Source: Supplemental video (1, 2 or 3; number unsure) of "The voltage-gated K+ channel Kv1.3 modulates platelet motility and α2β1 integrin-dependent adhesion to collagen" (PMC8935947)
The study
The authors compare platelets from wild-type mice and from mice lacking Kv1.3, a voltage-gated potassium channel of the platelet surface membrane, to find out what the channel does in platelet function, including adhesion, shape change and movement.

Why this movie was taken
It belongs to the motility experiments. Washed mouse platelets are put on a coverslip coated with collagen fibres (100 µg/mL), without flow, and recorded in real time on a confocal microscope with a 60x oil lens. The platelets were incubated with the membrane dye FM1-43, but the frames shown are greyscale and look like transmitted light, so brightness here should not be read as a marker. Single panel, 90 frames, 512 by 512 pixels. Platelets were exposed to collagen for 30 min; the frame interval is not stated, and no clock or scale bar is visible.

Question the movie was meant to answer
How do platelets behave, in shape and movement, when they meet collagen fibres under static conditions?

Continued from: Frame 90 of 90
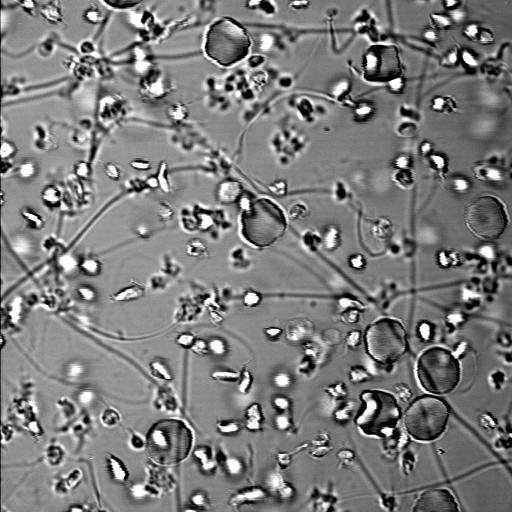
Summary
Platelets settling without flow meet fibrillar collagen and probably bind it through α2β1 and GPVI. From other work, GPVI signalling raises calcium, and actomyosin then contracts the cell; Kv1.3 should support the electrical drive for calcium entry (PMC8437091). Times are frame numbers, because the interval is unknown.

The collagen was bare at frame 1. Platelets and leftover red cells arrived by frames 8–13, and most early contacts were lost. The first durable binding came at frames 20–29: a pale platelet at the far upper left became a dark knot by frame 26, and a pair on the left upright strand darkened by frame 29. Fibres then straightened or swung toward such knots (frames 27–31 and 39–50). A knot lodged at the central-oblique crossing at frame 52. The sagging oblique fibre rose as a whole at frames 57–62, and its arch between two platelet sites flattened steadily from about frame 71 to 80, then stayed straight, consistent with held tension. Dark, held bodies kept multiplying to the end, while loosely bound neighbours were exchanged.

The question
The movie answers partly. On static collagen, these platelets first bind weakly and drift. From about frame 20, a growing subset becomes dark, lobed or spiky and holds position on fibres or in clusters, probably by activation and contraction. Anchored platelets seem to move the collagen more than themselves. I saw no definite crawling or broad lamellipodia, and filopodia are only suggested. Free-platelet displacement looks largely passive, since red cells wander back and forth too. Slow crawling could be missed, because neighbours exchange between frames. The paper's other transmitted-light movie, also of unknown genotype, shows many platelets settling on similar fibres but few dark knots and no obvious fibre rearrangement, so the response here is not inevitable on this surface. From other work, Kv1.3-deficient platelets show fewer filopodia and less directional persistence toward collagen (PMC8437091), but neither movie can be assigned without its label.

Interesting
1. Only the span of the oblique fibre between two platelet sites straightened (frames 71–80), while its continuation stayed slack. Distant platelets may share load through collagen, much as platelets shorten and kink fibrin (PMC5668372). Moderately sure; settling toward the glass is the main alternative. Blebbistatin, α2β1 blockade and z-stacks would test it.

2. Rosettes of small, rounded lobes appear away from thick fibres and at fibre ends. Two pale platelets at the far upper right became a rosette with more lobes than starting cells (frames 68–73), so some lobes are probably blebs or balloons, not separate platelets. The paper's fluorescence movie shows round, membrane-bound balloons growing in clusters, and ballooning on collagen is known in mouse platelets (PMC6012506). Low to moderate confidence. Annexin V, a calcium dye and αIIbβ3 blockade would test it.

3. Pale platelets became small, dark knots almost in place within a few frames, repeatedly (frames 24–26, 41–46, 82–84 and 87–89), perhaps an abrupt switch from loose contact to contraction. Moderate confidence, because most then held; tilting or losing an overlying neighbour could mimic single cases. Sparse labelling with faster calcium and actin imaging, with and without a GPVI–Syk inhibitor, would test it.

